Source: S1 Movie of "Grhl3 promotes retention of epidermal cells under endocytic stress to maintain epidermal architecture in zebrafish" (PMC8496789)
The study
The early zebrafish epidermis has two layers, an outer periderm and an underlying basal epidermis. Earlier work showed that loss of the actin-based motor Myosin Vb (goosepimples/myoVb) disturbs intracellular membrane transport and that some peridermal cells, especially over the head, round up. The authors use live imaging, gene expression and knockdowns to study the fate of such cells.

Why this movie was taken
It follows the dorsal head periderm of one living cldnB:lynEGFP embryo injected with a myoVb splice-site morpholino. Single panel. LynEGFP (green) marks cell borders and several membrane compartments inside the cells. Each frame is a maximum intensity projection of a confocal stack, so depth is lost. It runs from just before 50 to 55.5 hours post fertilization. The printed clock (apparently h:min:s) goes from 00:00:00 to 05:36:40 over 342 frames, about 59 s apart; the caption says 53 s per stack. Scale bar 25 µm.

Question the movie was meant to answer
What happens to rounded peridermal cells, and to the labelled compartments inside cells, over this period?

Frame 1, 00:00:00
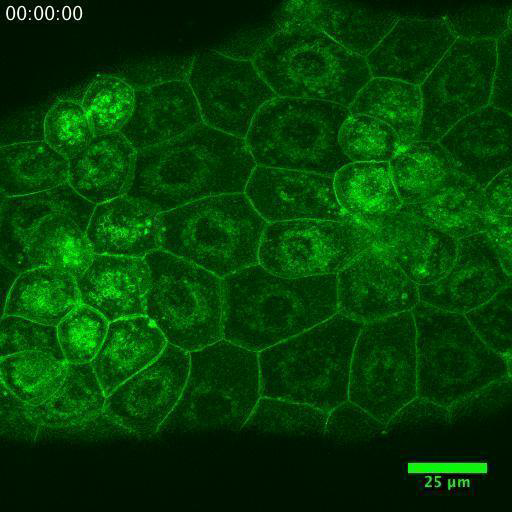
The periderm is the embryo's outermost skin layer, a sheet of flat cells joined edge to edge into a barrier over the basal epidermis. LynEGFP sits in membranes through a lipid anchor, so it reports both cell borders and membrane compartments inside. In other work, Myosin Vb carries recycling endosomes along actin toward the plasma membrane, replacing membrane that endocytosis removes. The morpholino reduces this motor, and the movie asks whether rounded cells stay, recover or leave, and what their compartments do meanwhile.

At about 50 hours the tissue is already mixed. Most cells remain broad polygons, about 25–35 µm across, with lynEGFP compartments in a loose ring around an unlabelled nucleus. Among them, clusters of cells have contracted to roughly 15–20 µm with convex outlines, and their interiors are packed with signal. This fits internal membrane build-up when recycling fails, although a taller cell would also look brighter in a projection. Intermediate cells suggest graded rounding, but one frame cannot show direction. Borders still enclose the rounded cells and their neighbours without obvious gaps, so the sheet appears continuous. Clustering probably reflects local differences in motor loss or tension; overlapping outlines hint that some rounded cells bulge above or beneath their neighbours.

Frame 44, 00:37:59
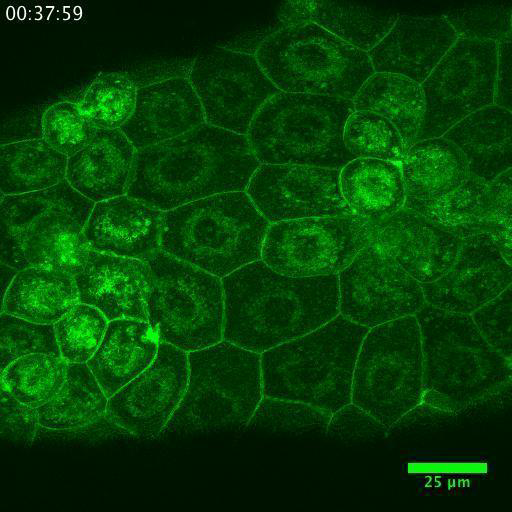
Rounded cells are staying in the sheet, and several are rounding further, so over these 38 minutes the process looks slow and progressive, with no visible loss or recovery. In the cluster on the far side of the head, angular borders have bowed into smooth arcs around three neighbours. This is consistent with rising cortical tension or weaker pull from adjoining cells, though neither is measured.

The clearest change is at a junction where one contracted cell meets flatter neighbours. A small lynEGFP spot grows steadily into a ragged patch roughly 5 µm across, while the cell's pointed corner draws in by about 3 µm. The retracting edge has probably gathered surplus membrane into folds or protrusions; a membrane fragment caught at the junction is an alternative. The surrounding borders remain, so there is no obvious breach.

Internal compartments stay packed in rounded cells and perinuclear in flat ones. Two less contracted cells of the near-side cluster hold honeycombs of hollow lynEGFP-outlined bodies about 1–2 µm across, probably swollen endosomes or lysosomes; both kinds of organelle accumulate in this morphant (PMC4169241). Such swelling therefore does not require strong rounding, and shape is changing without an obvious matching reorganization inside.

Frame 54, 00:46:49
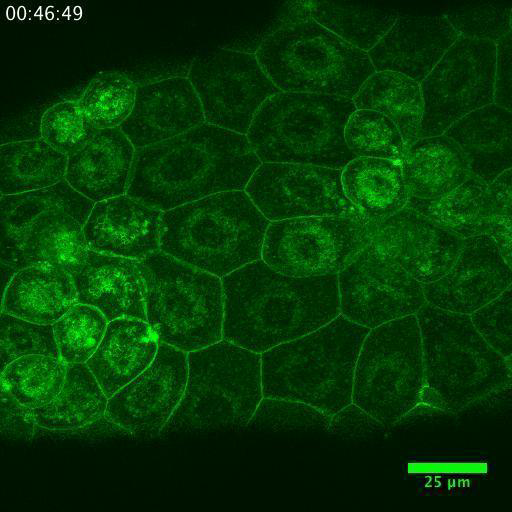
Rounded cells still hold their places in the sheet; over these nine minutes the clearest remodelling is at their edges. In the cluster on the far side of the head, the most strongly labelled cell shifts its ring of compartments about 1 µm away from one side, leaving a clearer crescent beneath that membrane. Where this edge meets a flat neighbour, two or three lynEGFP bodies about 2 µm across, already there at the start, persist and stand out as separate rounded bodies. They may be membrane blebs or fragments from the rounded cell, or enlarged endosomes in the neighbour; the projection cannot assign them.

At the opposite corner, the streak of junctional membrane draws into a compact spot, as expected if the contact is shortening. The cell above it regains a pointed corner, so outlines can sharpen as well as round, probably as neighbours pull on shared junctions.

The ragged patch in the other cluster persists without further growth, and no cell leaves. LynEGFP dims by about a tenth everywhere, borders included, so this is an imaging change rather than clearance of compartments.

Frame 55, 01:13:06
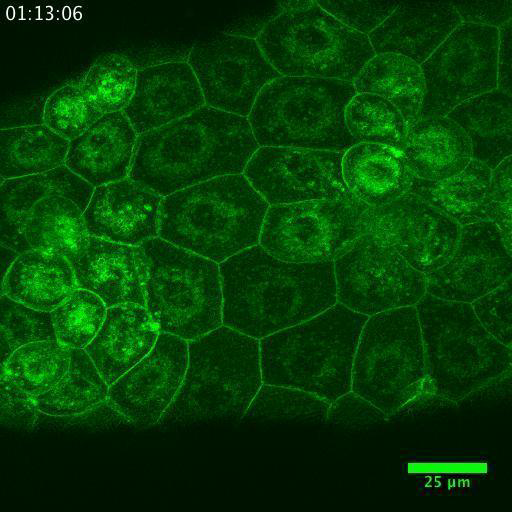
Rounded cells remain embedded, and the membrane gathered at their edges proves changeable across a pause of about 26 minutes in which nothing was recorded. In the far-side cluster, the most strongly labelled cell now has a nearly circular outline, and several neighbours show more complete arcs, consistent with continued rounding or bulging. The whole tissue has shifted about 5 µm, so a small change in tilt could also expose these outlines.

In the other cluster, the ragged junctional patch has roughly halved to a compact spot about 3–4 µm across, with a few small bodies beside it. The cell has probably taken some of this membrane back or shed it; the unrecorded stretch hides which. Inside that cell, the perinuclear ring has given way to scattered, coarser compartments, perhaps through clustering or fusion, or because the nucleus has moved in depth.

The far-side junctional spot has stretched into a streak again, so its earlier compaction was not lasting contact shortening. The same cells are all still in place and no gap has opened, so none was lost during the pause.

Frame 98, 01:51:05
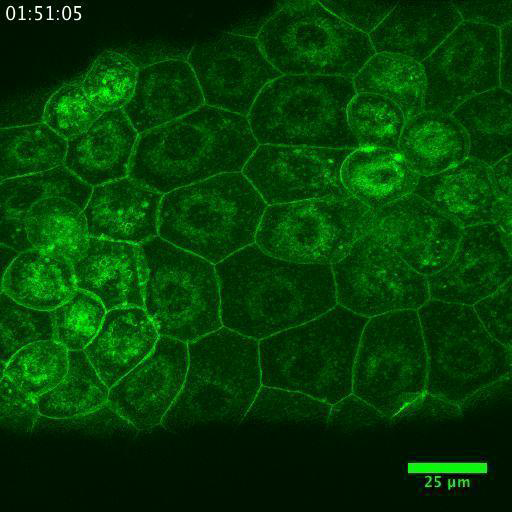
Rounded cells still stay in the sheet, but their outlines keep being reshaped. In the far-side cluster, the cell beside the most strongly labelled one acquires a sharp, nearly circular border, mostly within about seven minutes near 01:30, with a clear rim between that border and its packed compartments. Its sides have probably steepened as it rounds or bulges, since its diameter barely changes; a shift in depth could contribute.

The most strongly labelled cell goes the other way: its circular outline flattens along the upper contact and becomes more oval, so its rounding is not steadily progressive. Neighbours probably press or pull on it. LynEGFP intensifies along that contact late in the interval, perhaps from folded or overlapping membranes.

In the other cluster, the junctional spot dwindles almost completely, leaving an intact border. This supports transient surplus membrane, although resorption and shedding remain indistinguishable. Rounded cells' interiors stay packed, with no clear clearance.

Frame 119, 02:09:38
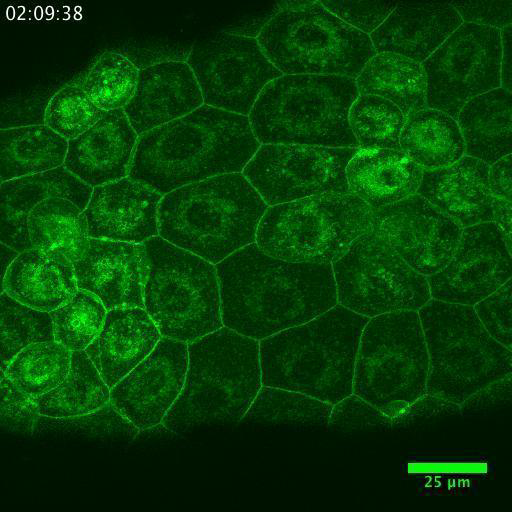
Rounded cells are still retained in the sheet, and here membrane is redistributed within and along them rather than lost. In the far-side cluster, the most strongly labelled cell broadens into an oval, and its once faint border beside the flatter neighbours becomes traceable. Its compartments spread toward the opposite membrane, narrowing the clear crescent there, so that space was not a fixed zone. Along its upper contact, the lynEGFP streak thickens into a patch and persists. Surplus membrane has probably folded or overlapped where the cells press together; clustered endosomes just beneath the contact are an alternative.

The neighbouring rounded cell gains a sharper, more complete border around 02:00 while its diameter shrinks only slightly, suggesting steeper sides more than strong contraction.

At the sheet's visible lower margin, a bright junctional streak shortens from about 02:00 into a small outlined body with a bright spot, perhaps a bleb or a folded cell edge. Surrounding borders remain closed, and rounded cells' interiors stay heavily labelled.

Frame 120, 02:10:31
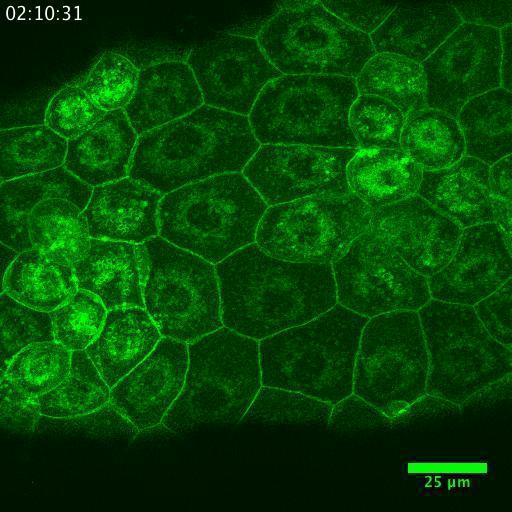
The periderm does not visibly change state over this single 53-second step: rounded cells keep their places, contacts and outlines, and no cell leaves or opens a gap. The reshaping described earlier therefore takes minutes or longer, as expected for slow shifts in cortical tension and junctional membrane.

Inside the cells, the fine lynEGFP texture differs between the two frames while each cell's overall pattern, a perinuclear ring or a packed interior, persists. Individual endosomes probably move too far in a minute to be followed here, though noise could contribute. All lynEGFP signal, in borders and in flat and rounded cells alike, brightens together by about a tenth, so this is an imaging change and not accumulation of compartments.

In the near-side cluster, some rounded cells carry doubled rims in both frames. Their side walls probably slope, so that upper and lower edges project separately, consistent with bulging; overlapping neighbours could look similar.

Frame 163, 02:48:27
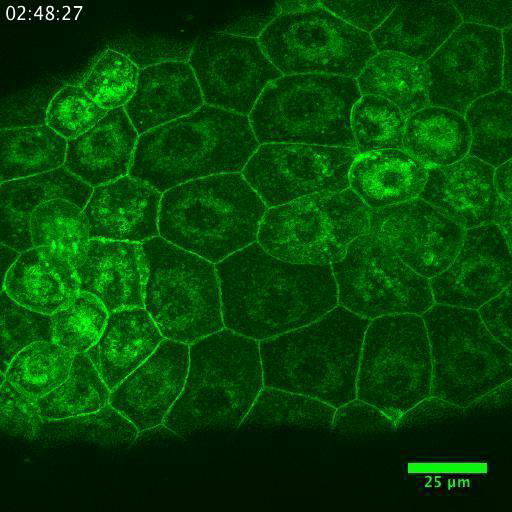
Rounded cells remain in the sheet, and the strongest change is how their compartments are arranged. In the far-side cluster, the most strongly labelled cell gathers its compartments into a compact ring around an unlabelled nucleus, and a clear rim opens inside an increasingly complete border. Its upper-contact patch gradually thins to a streak near one corner, so the earlier accumulation was not permanent. Surplus membrane was probably taken in or spread along the contact. The neighbouring rounded cell does the reverse, with compartments covering most of its nuclear hole. Packing therefore varies without a shared direction, and nuclear depth could contribute.

A broad cell beside this cluster loses its distinct perinuclear ring to scattered spots, and several near-side cells show coarser spots. Clustering or fusion of endosomes is plausible, but neither is resolved.

At the lower margin, the small outlined body collapses into a triangular patch at the junction, more like a transient fold or bleb than a departing cell. No cell leaves and no gap opens.

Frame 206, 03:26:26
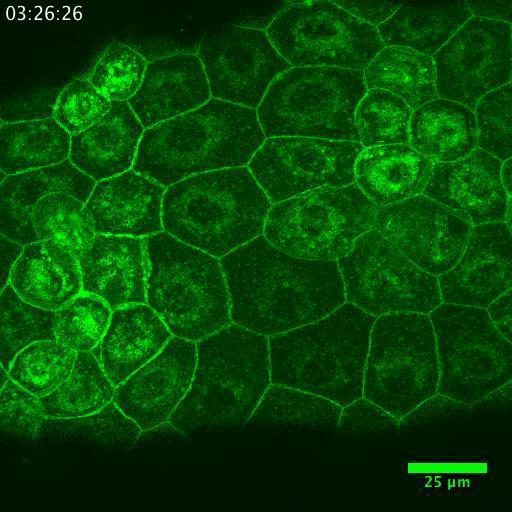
Rounded cells stay in the sheet, and some compartment patterns seen earlier now reverse, so this looks more like turnover than one-way accumulation. The broad cell beside the far-side cluster regains a clear perinuclear ring from about 03:17, and the rounded cell next to the most strongly labelled one shows its nuclear hole again. Neither earlier loss was lasting. In the near-side cluster, coarse lynEGFP spots shift position inside a rounded cell and its less rounded neighbours but stay about as coarse as before, so large endosomes are being rearranged without clear dispersal.

At the lower margin, the triangular patch shrinks to a plain three-cell junction, which fits a fold or bleb being resolved; shedding cannot be excluded. Junctional membrane instead intensifies late where rounded near-side cells meet, probably through overlap or tighter contact. Interiors of rounded cells remain heavily labelled, and no cell leaves or opens a gap.

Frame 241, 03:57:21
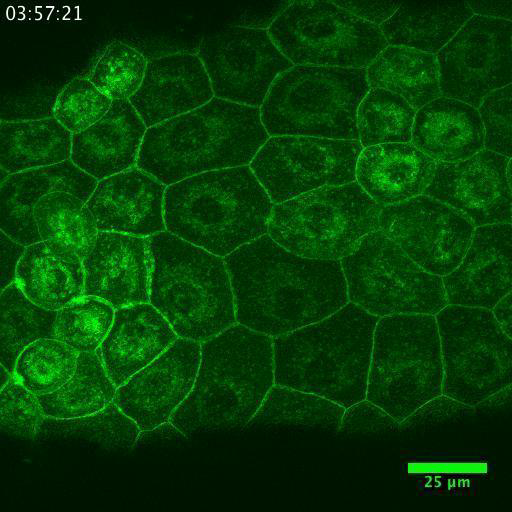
Rounded cells are still retained, and two in the near-side cluster now contract at their outer corners, where they meet flatter neighbours. The lower cell loses its pointed corner, shortens along that axis from about 23 to 21 µm and becomes nearly circular; the upper one changes less. LynEGFP gathers into a bright patch at each of these corners, from about 03:34 in the lower cell and 03:41 in the upper, and both patches are largest at the end. This repeats the earlier link between corner retraction and local membrane build-up, so the shrinking contact probably folds its surplus membrane or pushes it into blebs. Endosomes clustered beneath the corner remain possible.

In the cell between them, compartments sit away from one border, leaving a clearer crescent.

Over the last eight minutes all lynEGFP fades by about an eighth, borders included, so bleaching or a focus change is likelier than clearance. The most strongly labelled far-side cell keeps its perinuclear ring, and no gap opens.

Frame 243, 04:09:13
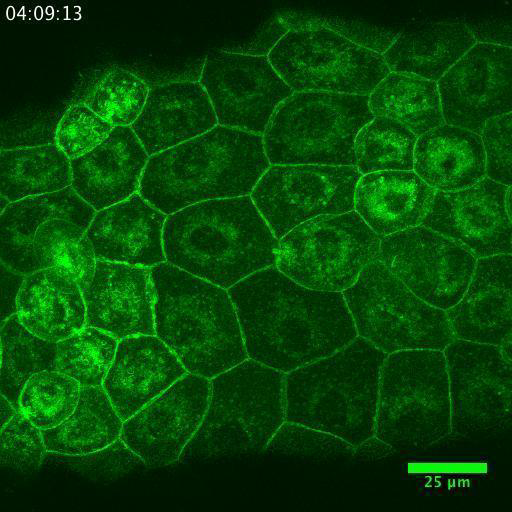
Rounded cells remain in the sheet, and some outlines are now angular again, so rounding is partly reversible even where cells do not fully flatten. Nothing was recorded for almost 12 minutes here, so the course of the change is unseen. In the near-side cluster, the middle cell has exchanged its smooth arc for a pointed corner, and its thick upper contact has thinned to a junctional spot. The patch at the upper outer corner has shrunk to about half, suggesting that gathered membrane spread, was taken in or was shed; the lower corner's patch is more ragged but just as large. The most strongly labelled far-side cell also has corners again, probably as neighbours pull on shared junctions.

The broad cell beside that far-side cluster does the opposite: the contact at one end has shortened by roughly 2 µm, and a faint thickening there has become a clear lynEGFP patch. Edge retraction with membrane build-up thus also occurs in a less rounded cell.

The head has shifted about 9–12 µm, so tilt may alter some outlines. Signal rises again in all cells, making focus a likelier cause of the earlier fade than bleaching. No gap opens.

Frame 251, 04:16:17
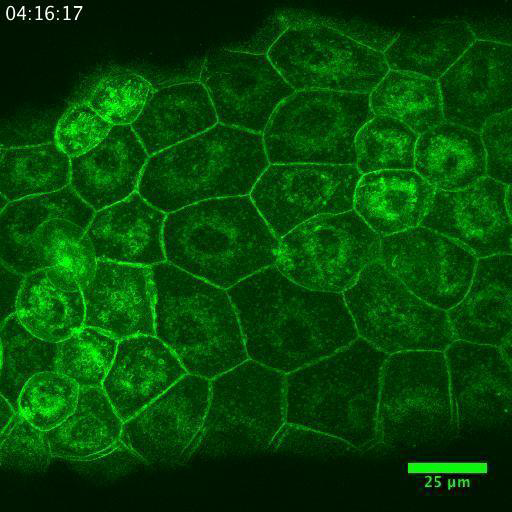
Rounded cells keep their places and nearly unchanged outlines over these seven minutes, while their compartments continue to rearrange. In the near-side cluster, the upper rounded cell's compartments resolve into a clearer ring around its unlabelled nucleus, with a rim beneath the border. In the angular cell beside the middle rounded cell, a few hollow lynEGFP-outlined bodies roughly 1–2 µm across stand out from about 04:12; the middle contracted cell holds similar ones throughout. Label on the outside of a hollow body suggests enlarged endosomes or vacuoles, perhaps swollen by fusion or slowed recycling, but no fusion is seen, and a small depth change could expose those in the angular cell. Such bodies occur in both a more and a less rounded cell, so they do not track rounding closely.

The membrane patches at the two outer corners persist, as does the one on the broad cell beside the far-side cluster, which becomes more ragged, so these have not yet resolved.

Borders doubled only at the lower margin in the last frame probably reflect movement during the stack, not new folds. No cell leaves.

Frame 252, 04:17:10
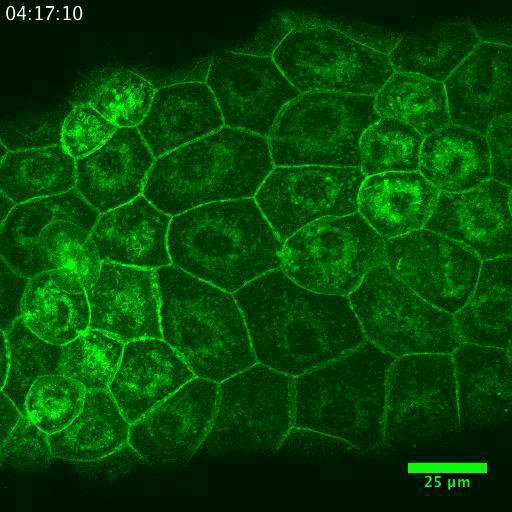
Rounded cells keep their places and contacts over this 53-second step, and their hollow compartments persist. In the near-side cluster, the middle contracted cell still shows several lynEGFP-outlined bodies about 1–2 µm across beside its packed compartments, and one beneath its upper contact can be matched between the two frames, although the whole sheet shifts by about 2 µm. They are probably enlarged endosomes or vacuoles that last for minutes, unlike the fine lynEGFP texture, which changes from frame to frame. Those in the adjoining angular cell are harder to pick out, most simply because they or the tissue moved in depth. Hollow bodies thus occur in both more and less contracted cells, as expected if they do not depend on rounding.

The membrane patches at the two outer corners and on the broad cell persist. The doubled borders at the lower margin largely become single, supporting movement during the previous stack rather than folding. No cell leaves and no gap opens.

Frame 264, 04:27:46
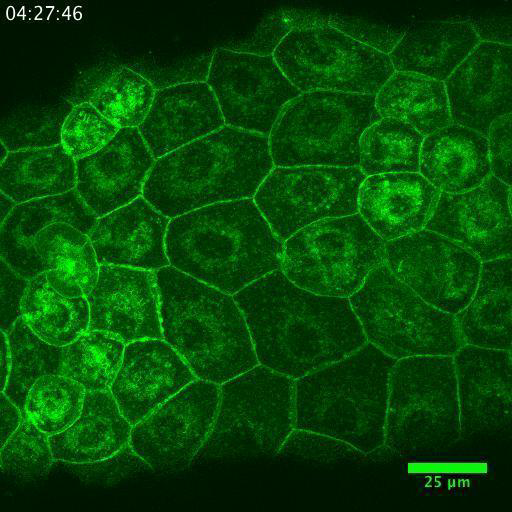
Rounded cells remain in the sheet, while some of the membrane gathered at retracted edges begins to resolve. On the broad cell beside the far-side cluster, the ragged lynEGFP patch thins over these ten minutes to a small remnant on an intact contact. The junctional spot above the middle near-side cell also shrinks, by about two fifths, whereas the patches at the two outer corners hold their size. Resorption, spreading along the contact or shedding could each explain the losses.

In the near-side cluster, the uppermost contracted cell's lower border sharpens by about 04:19 into an arc across the upper rounded cell, whose own upper border crosses the other way. Both outlines enclose a shared lens-shaped area, so these cells probably overlap in depth, through bulging or sloping sides, though the projection cannot show which lies on top.

The lower rounded cell's compartments spread toward its border, narrowing its clear rim around a still visible nuclear hole. The middle cell's hollow bodies remain visible throughout, so these compartments last at least ten minutes. No gap opens.

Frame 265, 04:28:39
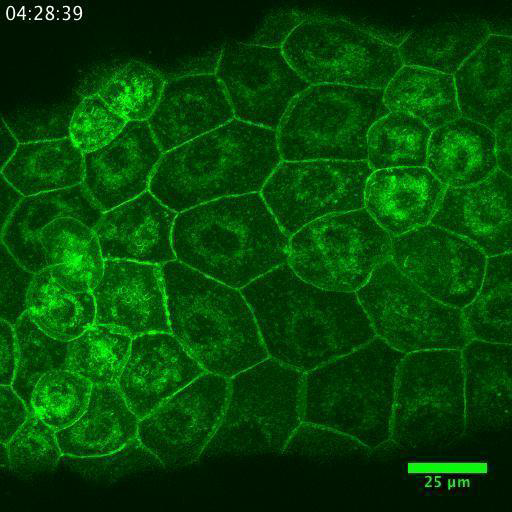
Rounded cells keep their contacts, outlines and overlaps over this 53-second step. In the near-side cluster, the uppermost contracted cell and the upper rounded cell still enclose their shared lens-shaped area in both frames, although the sheet moves about 2–4 µm, more at the far side than here. An overlap that survives this movement and a probable change of tilt supports real bulging or sloping of one cell over the other.

The middle contracted cell keeps its hollow lynEGFP-outlined bodies, about 1–2 µm across; one beneath its upper contact can be matched across the step, while others are blurrier in the second frame, probably through movement or a small change in depth. They are probably swollen endosomes that persist rather than form and vanish within a minute.

The outer-corner patches persist, and no cell leaves.

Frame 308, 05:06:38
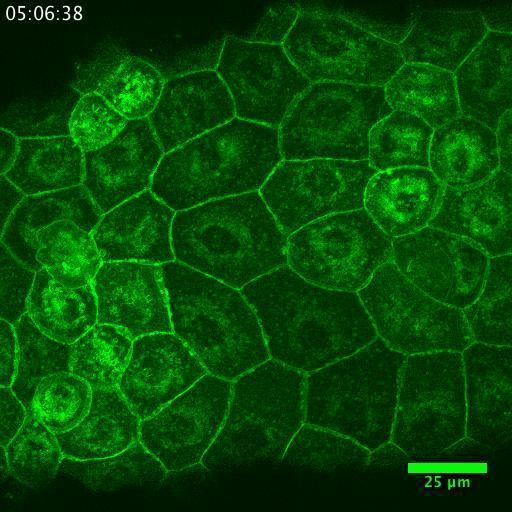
The uppermost contracted cell of the near-side cluster abruptly begins to bleb, the fastest shape change so far. It keeps a smooth outline until 05:04:52; within two minutes rounded bulges about 3–4 µm across push out on one side and a smaller one appears at its contact with the flat neighbour opposite, while its length falls only from about 24 to 23 µm. Pressure from its contracting cortex is probably driving cytoplasm out where membrane has come loose. Its nuclear hole was already indistinct by about 04:55. It still overlaps the upper rounded cell, which now has straighter sides, and no gap opens. This could begin detachment, but the cell is still in place.

Meanwhile a broad flat cell between the two clusters enters mitosis. Its perinuclear ring breaks down between about 04:51 and 04:54, before the blebbing, and from about 05:01 two lynEGFP concentrations flank a small unlabelled zone, probably spindle poles on either side of the chromosomes.

The upper rounded cell's outer-corner patch disappears by about 04:38, whereas the lower one's persists. In the far-side cluster, the most strongly labelled cell rounds again, with a wider clear rim around its compartments, so its earlier angular shape was temporary.

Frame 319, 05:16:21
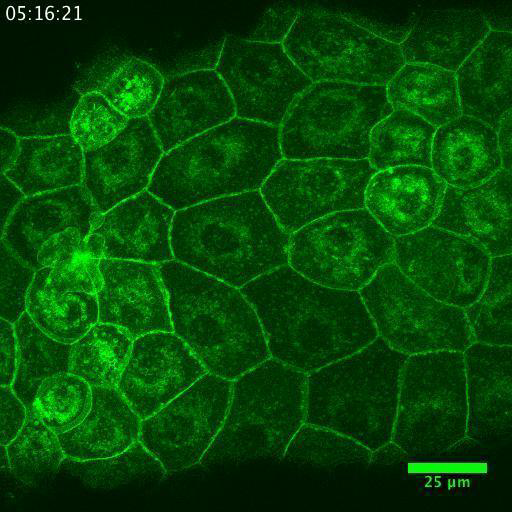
The uppermost contracted cell of the near-side cluster now breaks up its outline and is probably being extruded, so its first bulges do look like the start of detachment. Small blebs line its right-hand contact by about 05:10, while a teardrop-shaped body appears on the junction above. By 05:12 to 05:15 these give way to rounded lobes roughly 5–9 µm across, splayed like petals around a brightening centre. Cortical actomyosin contraction probably drives cytoplasm out wherever membrane loosens from the cortex; apoptosis would look similar, but no death marker is shown.

By 05:16 lynEGFP concentrates in one intense focus, and neighbouring borders run straight into it. The neighbours have probably drawn their junctions together beneath the cell, as in the zebrafish enveloping layer, where an actomyosin ring contracts around a damaged cell (PMC5665469), leaving the lobes lying over them. No gap opens, and the cell remains attached.

The upper rounded cell keeps its nuclear hole and packed compartments, and other rounded cells stay intact, so rounding does not commit them all to leave together. The flat cell in mitosis keeps its two lynEGFP poles and unpinched borders.

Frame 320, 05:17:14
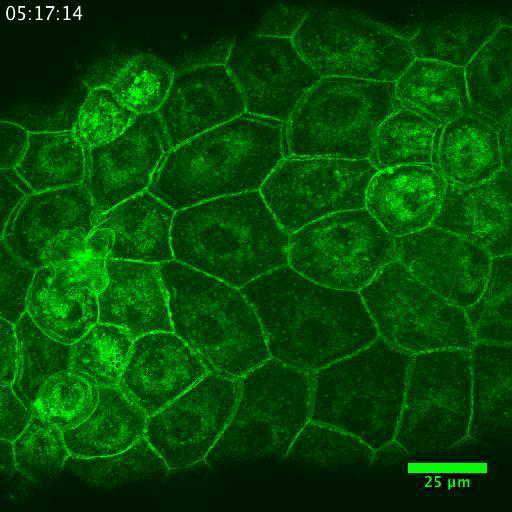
The uppermost contracted cell of the near-side cluster is still being extruded but remains attached. Over these 53 seconds its rounded lobes stay splayed around the lynEGFP focus, and the one over the right-hand neighbour becomes a clearly outlined lobe, apparently growing from about 5–6 to 9 µm wide. Cytoplasm is probably still entering this lobe, although the embryo moved during the stack, doubling borders across the sheet, and the same movement could have exposed more of it.

The focus looks more diffuse, and the right-hand border now meets the lobe's edge instead of running visibly into the centre. Shifted overlying lobes probably hide that junction, so neighbour convergence can be neither confirmed nor ruled out here. No gap opens.

The middle contracted cell's honeycomb of hollow bodies, about 1–2 µm across and probably swollen endosomes, is present in both frames and crisper in the second. This cell keeps its swollen compartments while its neighbour is lost, and it shows no blebbing. Other rounded cells stay in place.

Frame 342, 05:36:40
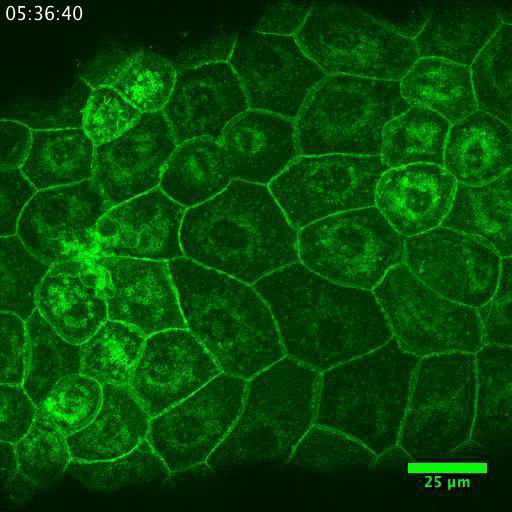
The uppermost contracted cell of the near-side cluster keeps blebbing as it is extruded and breaks into fragments. From about 05:20 to 05:33 the lobe over the right-hand neighbour repeatedly pushes out and withdraws rounded bulges, as expected while a contractile cortex is still active. One bulge stretches to a neck and separates at about 05:25 as a hollow body 5–6 µm across, about 10 µm away over the neighbour, where it remains. The other lobes crumple from about 05:23 into ragged, strongly labelled membrane, but the right-hand lobe survives, shrunken to about 6 µm and partly outlined. Neighbouring borders again meet at the remnant without a gap, supporting closure beneath it, although overlying lobes hide the junctions. Debris still clings to the sheet at the movie's end.

The broad flat cell between the two clusters meanwhile divides. Its two lynEGFP poles separate from about 05:19 to 05:26, the border notches inward from about 05:28 and on both sides by 05:31, and two daughters roughly 20 µm wide reform perinuclear rings; the pinch is not visibly complete. Flat periderm cells can thus still divide here, fitting other work in which myoVb-deficient periderm retains its division potential for longer (PMC4169241).

The other rounded cells remain, packed with compartments.

